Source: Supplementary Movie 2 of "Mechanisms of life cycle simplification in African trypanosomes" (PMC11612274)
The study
The authors compare genomes of Trypanosoma brucei isolates that form transmissible stumpy forms with those of monomorphic clades that spread without tsetse flies. They use CRISPR-Cas9 to put clade-specific gene versions into a developmentally competent line (EATRO 1125 AnTat1.1 J1339) and test the effects.

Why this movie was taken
It is one of five motility movies for Tb927.11.3400 (FAZ41, a flagellum attachment zone component). Here both alleles are replaced by the T. b. equiperdum type BoTat sequence; the other movies show the T. b. brucei sequence, the type OVI sequence and add-backs. Live cells in HMI-9 medium under a coverslip were imaged at 40x, one image every 0.25 s, 100 images (99 frames in this file). The background was subtracted, the image inverted and cells tracked with TrackMate. There is no fluorescent marker. Magenta circles appear to mark detected cells and coloured lines their tracks (colours not explained); whole tracks are drawn from the first frame. Single panel, no scale bar or clock.

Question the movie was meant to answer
How do cells carrying the BoTat version of FAZ41 move, and how far does each travel?

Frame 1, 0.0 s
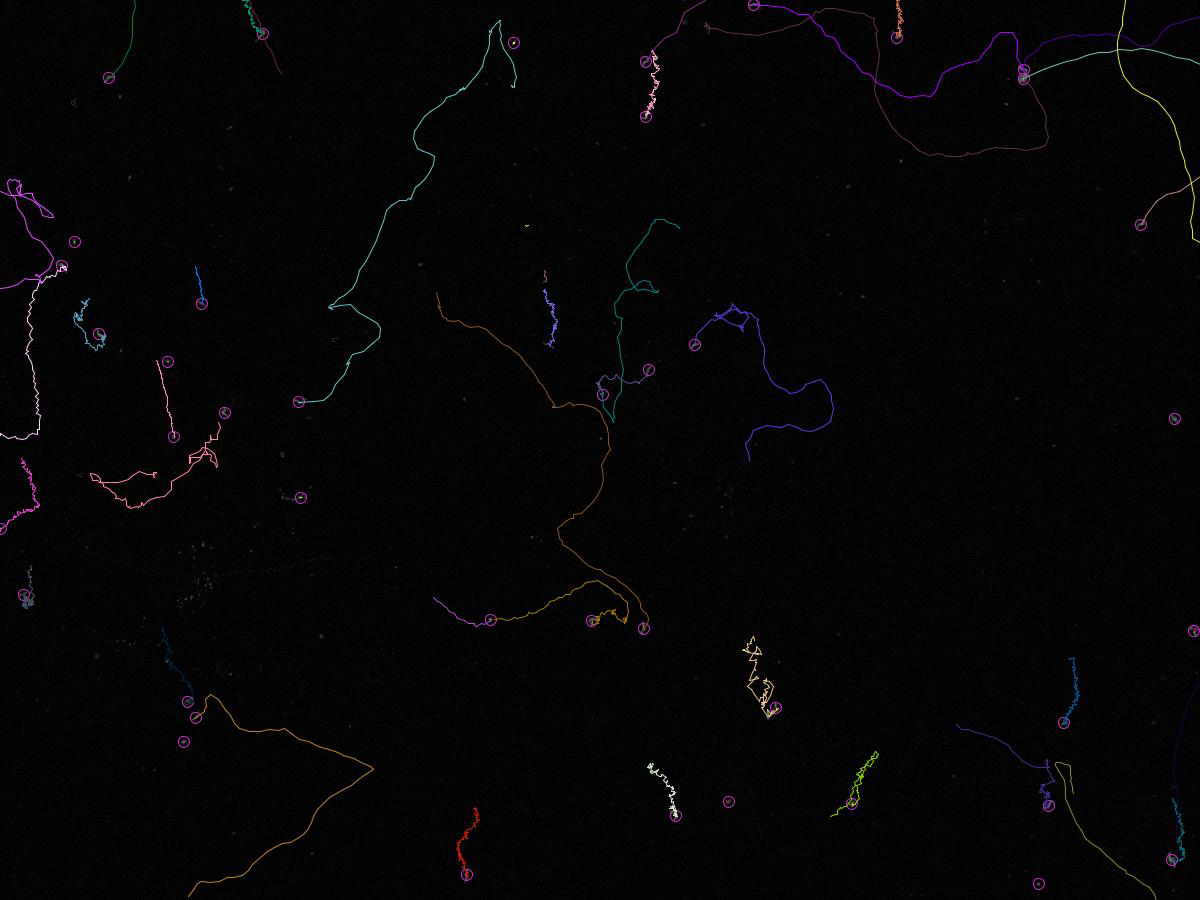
Each cell is a bloodstream-form Trypanosoma brucei driven by a single flagellum. In trypanosomes generally, dynein motors bend the axoneme, which runs beside the paraflagellar rod, and waves usually travel from the flagellar tip toward its base, pulling the cell tip-first. The flagellum attachment zone (FAZ), a line of filaments and membrane junctions, fastens the flagellum along the body, so each beat also bends and turns the cell. Waves starting at the base can reorient it, and alternating runs and turns produce tumbling. Here both FAZ41 alleles carry the BoTat sequence; the experiment asks whether cells with this attachment component still swim persistently and how far they get.

The population is live and mixed in behaviour. Because whole tracks are already drawn, they summarise travel still to come. Some cells will make long, smooth paths with sharp turns, indicating sustained propulsion broken by reorientation. Others follow short, jagged paths, consistent with flagella that beat without a steady heading. Many of these short paths lead from the circled start in nearly the same direction, so the medium is probably drifting and part of their displacement is passive. BoTat FAZ41 therefore does not abolish directed swimming, but this frame alone cannot show whether it reduces it.

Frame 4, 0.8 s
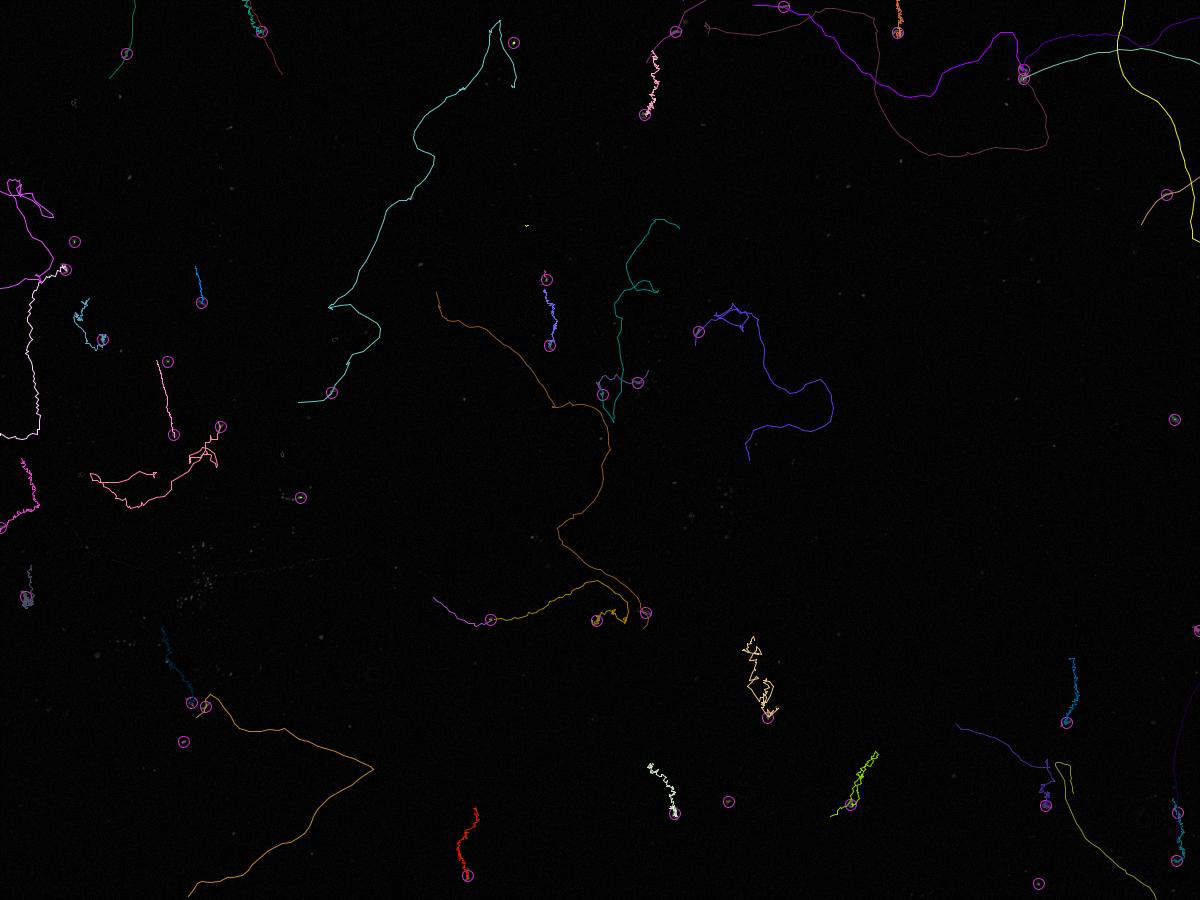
The runners keep a heading through many flagellar beats, so their flagella are producing net thrust. In other work, the tip-to-base beat of T. brucei runs at roughly 15 to 20 per second (PMC6737910), so each 0.25 s step averages over several. The cell on the long, zigzag upward path advances by similar amounts at each step, and several cells near the upper edge also move steadily without reversing. In these cells, BoTat FAZ41 probably still couples the beat to the body well enough for forward swimming.

Other cells shift back and forth or hardly advance. One with a tangled path stays near its start. Its circle jumps away in the last step, but the cell's own image remains uncircled where it was, so this is a tracking hop rather than a body movement, and its tangled path overstates how erratically it moves.

Several circled objects without tracks do not move at all. They may be attached cells or debris, and their fixity makes stage drift unlikely, leaving slow medium flow as the better explanation for the shared drift. Under 1 s is too short to judge persistence.

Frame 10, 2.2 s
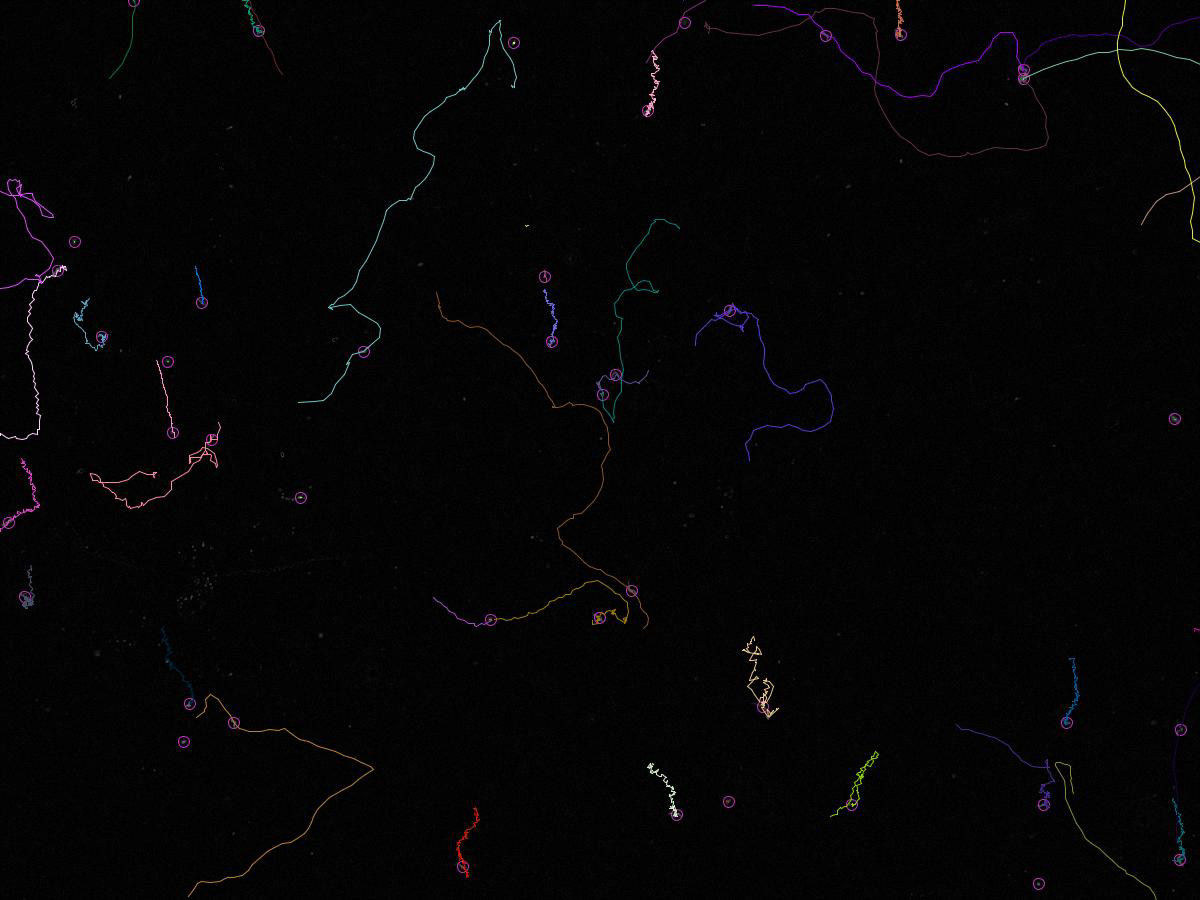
The swimmers now show run-and-turn behaviour. One BoTat FAZ41 cell, a long-path swimmer, slows at the point of a hook in its path at about 1.2 s, swings more than a right angle, and then runs steadily on the new heading. In other work, trypanosomes reorient when tip-to-base beating gives way to base-started waves, or when the body bends strongly. Either could explain this, but frames 0.25 s apart cannot resolve the waveform.

The cell on the zigzag path stalls at about 1.5–1.8 s, then resumes roughly the same course. This corrects the earlier view that its thrust was uniform. Another barely advances at first and then speeds up, so propulsion is probably intermittent within single cells.

At least two swimmers leave the field, so the fastest cells' distances are cut short. Cells on jagged paths mostly shuffle by small amounts, with little net travel, and the trackless objects remain fixed.

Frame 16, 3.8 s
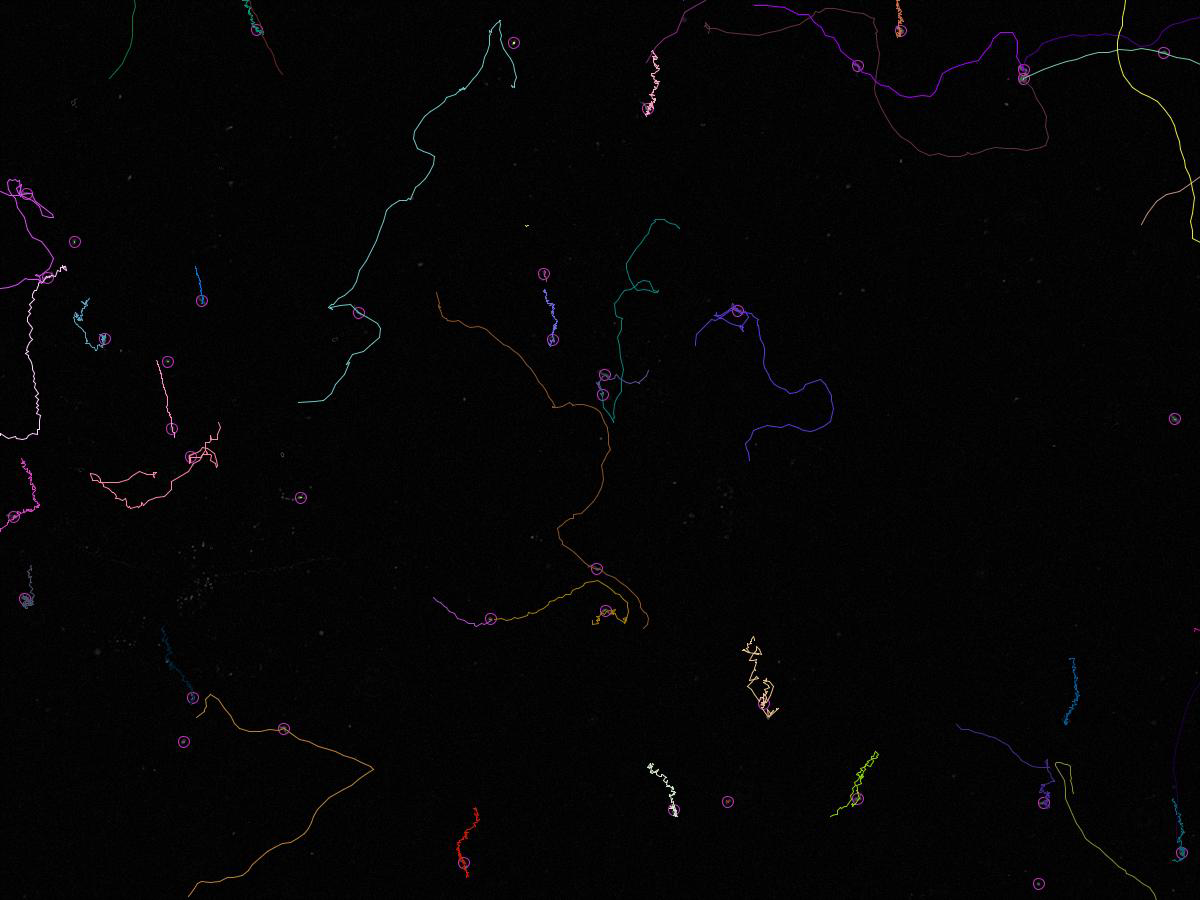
Several BoTat FAZ41 cells now swim persistently, and one shows that turning need not interrupt thrust. The cell on the zigzag path rounds a bend of roughly a right angle over about 1 s, advancing at every step and slowing only a little. Unlike the earlier hooked turn, this looks like gradual steering, probably from a sustained asymmetry in body bending or waveform while tip-to-base beating continues; the beat itself is not resolved. The cell that turned at 1.2 s keeps moving along its new heading, so that reorientation led to a real run.

Another swimmer enters from the field's edge and heads inward, while a cell near the same edge leaves, so track lengths still understate travel.

The tangled-path cell edges away from its start, whereas another lingers within a knot of its path, consistent with beating without a stable heading. Many short-path cells shift slightly the same way while trackless objects stay fixed, which supports slow medium drift.

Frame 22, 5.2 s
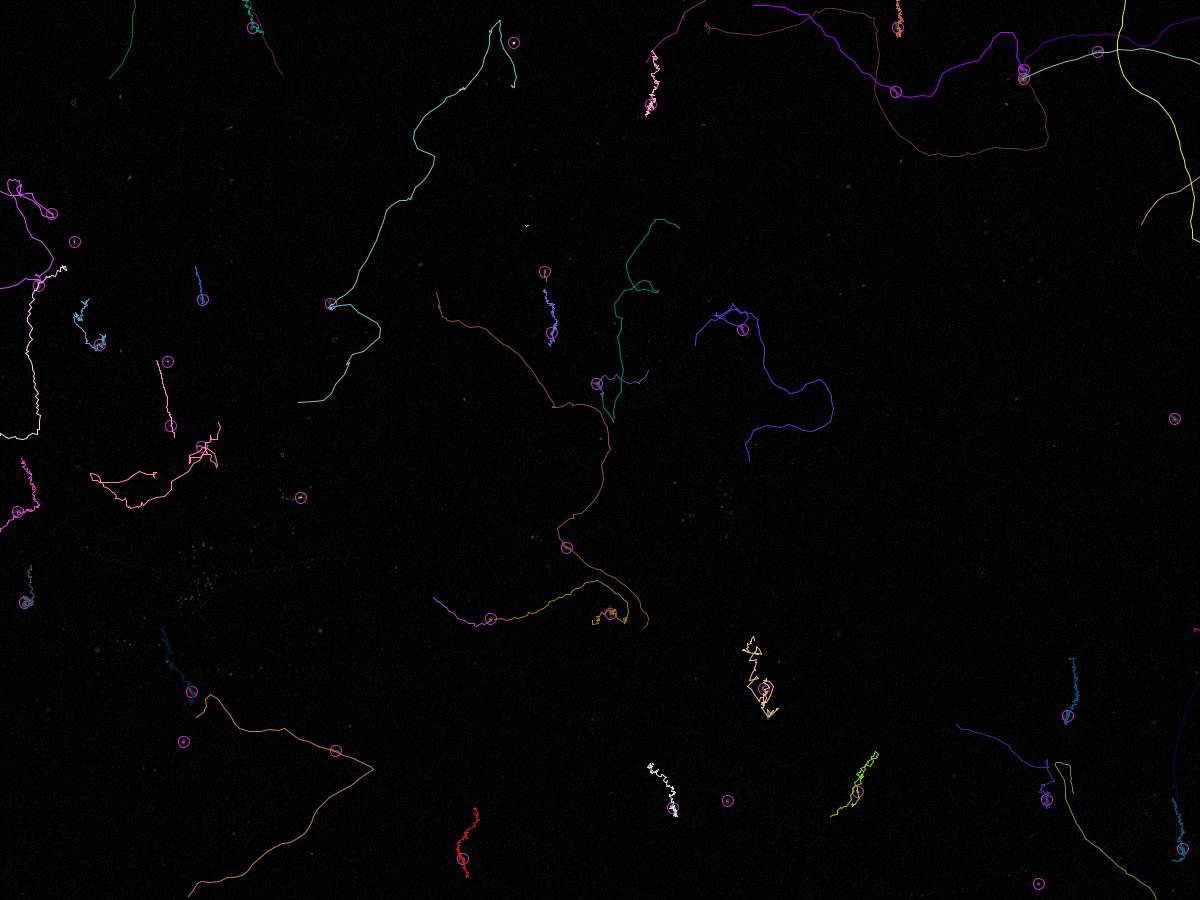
The BoTat FAZ41 cell on the zigzag path has stopped making headway, although its flagellum may still be beating. It swims on to the sharp corner of its path by about 4.5 s, then stays there within a cell's small shuffle until 5.2 s. The drawn path leaves this corner on a very different heading, so the pause is probably the start of a reorientation, with tip-to-base beating interrupted or briefly opposed by base-started waves. The same cell steered smoothly a second earlier, so single cells appear to use both turning modes.

Other runners hold their headings. The cell that entered from the edge travels fastest, while another climbs its path slowly but at every step. Both outrun the slow drift shared by short-path cells, confirming active propulsion. Cells in tangled paths still linger.

Another swimmer has crept up to a fixed detection and now hardly moves beside it. From 4.5 s the fixed detection is no longer circled, probably because the two outlines are too close for the tracker. It had already been slowing before it arrived, so contact need not be what stopped it, though brief attachment is possible.

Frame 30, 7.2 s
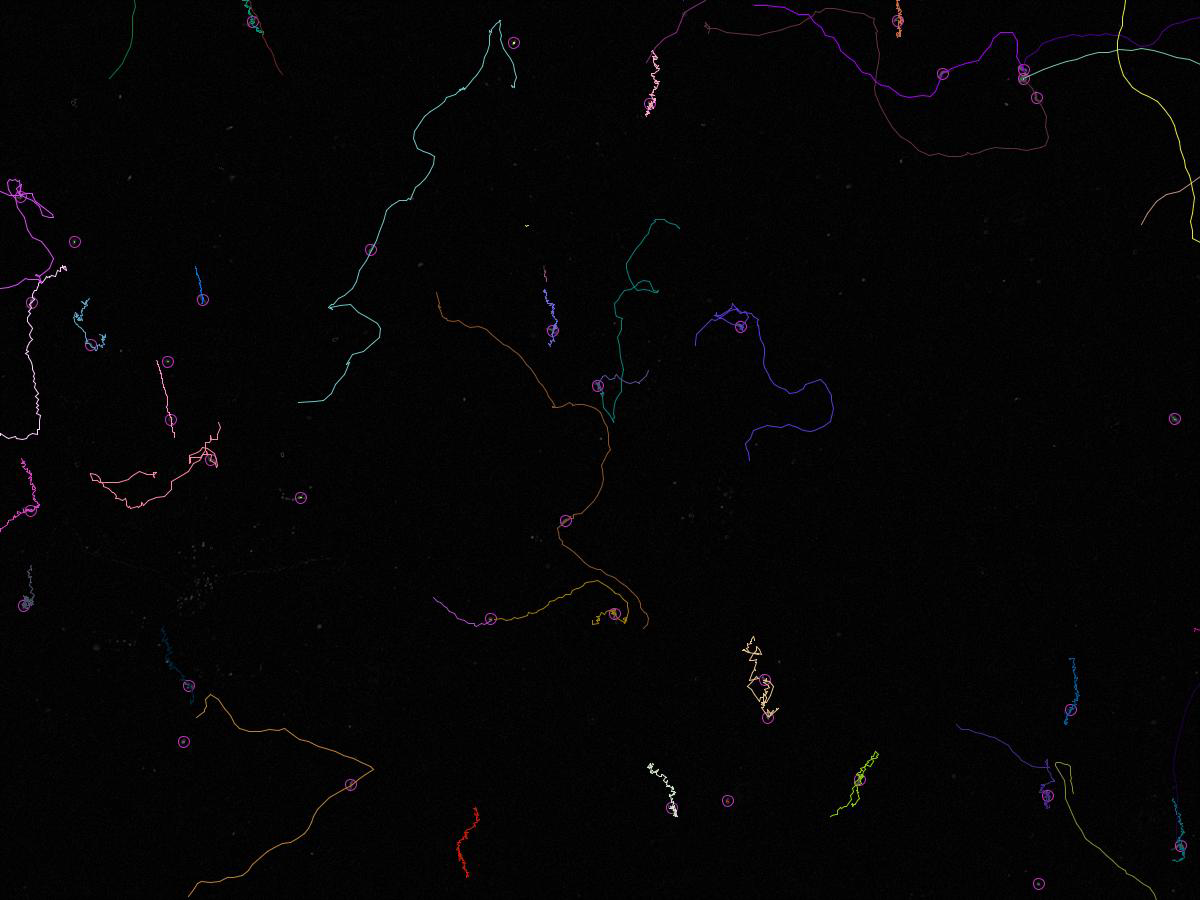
The BoTat FAZ41 cell on the zigzag path completes its reorientation, which supports reading its stop as part of a turn. It stays put until about 5.5 s, then makes steady headway on its new heading. Another runner does the same faster: it slows for a single step at the apex of its path, at about 6.2–6.5 s, turns well past a right angle and swims off. Tip-to-base beating has probably resumed in the first after base-started waves or strong bending turned it; the second was so brief that bending alone could suffice. The beat is unresolved.

Two other swimmers round bends without stopping, one much more slowly. A third goes back almost along its own path, either turning about or briefly swimming backward; without knowing which end leads, I cannot tell.

The fast cell that entered swims up to a pair of stationary detections, overlaps them for one frame, and leaves at about 7.0 s on a course roughly a right angle from its approach. Contact may have deflected it. The drawn track changes there, so the tracker probably split one swimmer's run in two and its identity is inferred.

In the tangled path a second, motionless detection appears from 5.5 s, exactly where the circle had earlier hopped, so a faint fixed object lies there beside the slow cell.

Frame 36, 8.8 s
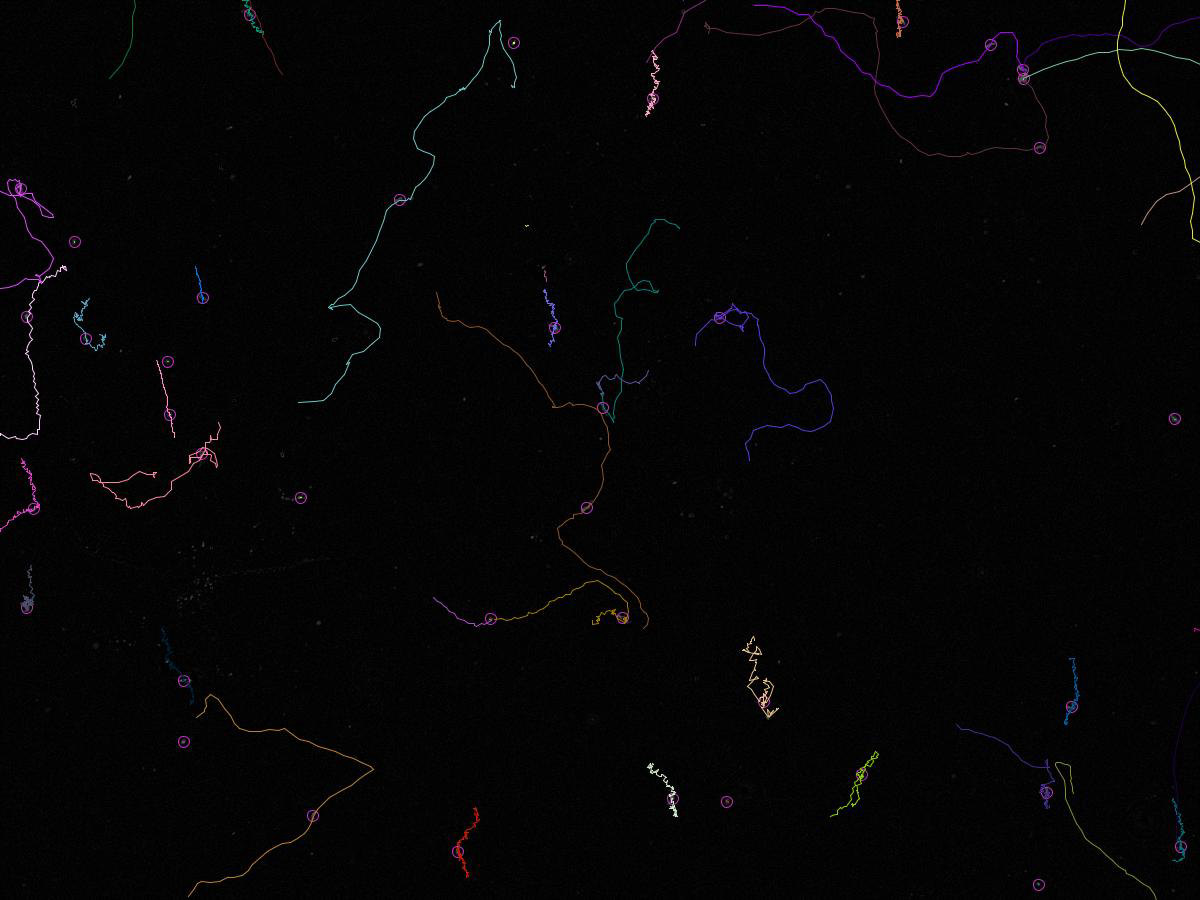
BoTat FAZ41 cells are mostly in a running phase, which shows that their reorientations lead to sustained thrust. The zigzag-path cell advances at every step on its new heading, and the fast cell that turned at the stationary pair keeps moving as it enters a broad bend.

Two other swimmers restart after pauses. The cell lingering in a knot of its path barely moves until about 7.8 s, then makes a dash of under a second and stops again, so its thrust returns only briefly. The cell that has waited beside a fixed detection for about four seconds moves across it from about 8.2 s and is clear of it, and swimming, by 8.8 s. While waiting it did not follow the drift of the short-path cells, so it was either weakly attached or beating just enough to hold its place. The fixed detection is circled again for one frame as the drawn track changes, so the tracker probably split this cell's run. In both cells, tip-to-base beating has probably regained dominance, at least briefly, but the waveform is unresolved.

One cell on a jagged path moves slowly against the shared drift of its short-path neighbours, so some irregular paths also include active propulsion. The faint fixed object in the tangled path is no longer circled after 7.5 s, a detection gap.

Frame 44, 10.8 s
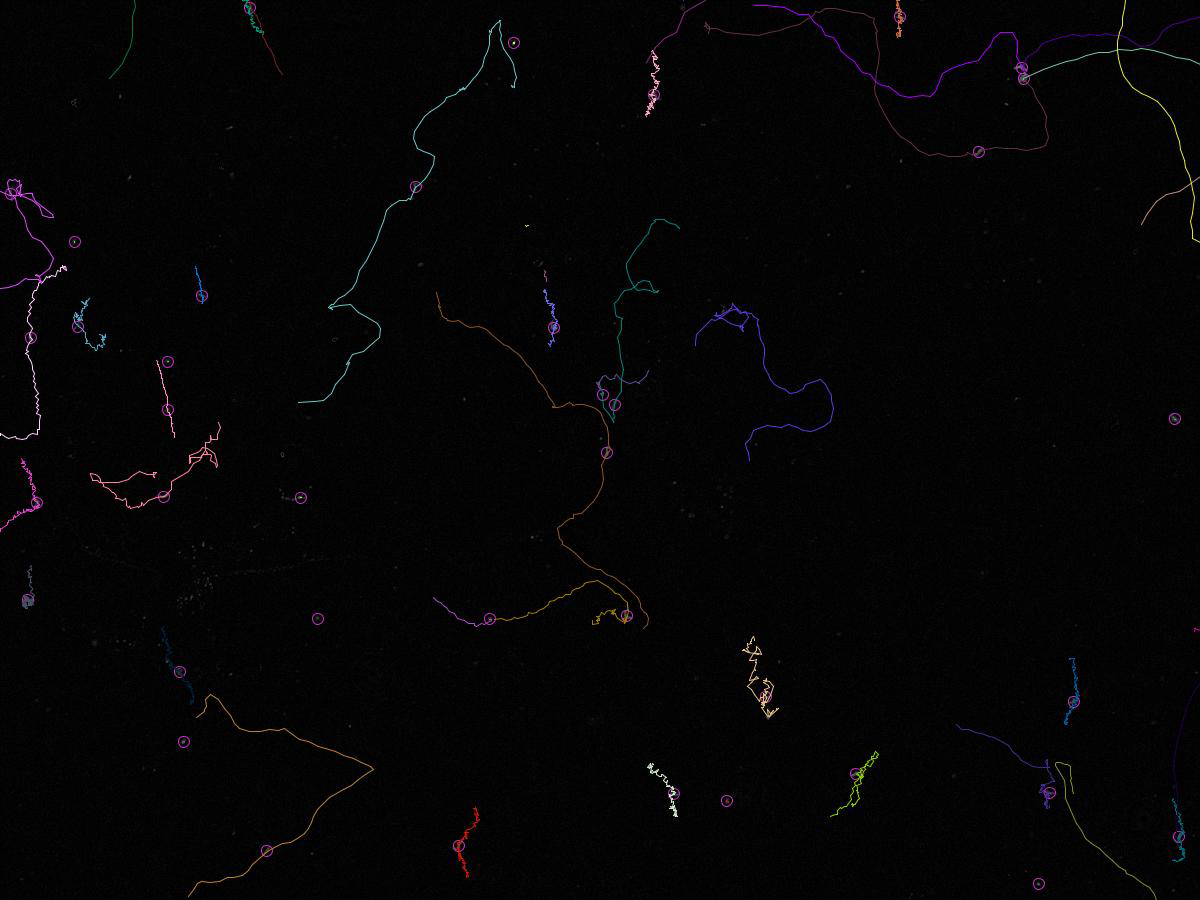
BoTat FAZ41 cells now switch between run and pause out of step with one another, as expected if each flagellum controls its own beat. One tangled-path cell begins a real run: after shuffling in its knot, it leaves at about 9.5 s and advances at each later step. This revises the picture of tangled-path cells as a fixed, poorly moving class; some are swimmers caught between runs, probably regaining dominant tip-to-base beating.

The zigzag-path cell does the opposite. It nearly stalls at a small kink from about 9.0 to 10.0 s, then resumes a similar heading, so a pause need not produce a large turn.

The fast cell slows briefly at its bend, turns roughly a right angle and runs on. Another swimmer arcs smoothly into the stationary pair; overlapping detections hide whether it touches them.

Two other runners advance steadily. Many short-path cells still creep together while trackless objects stay fixed, again consistent with medium drift.

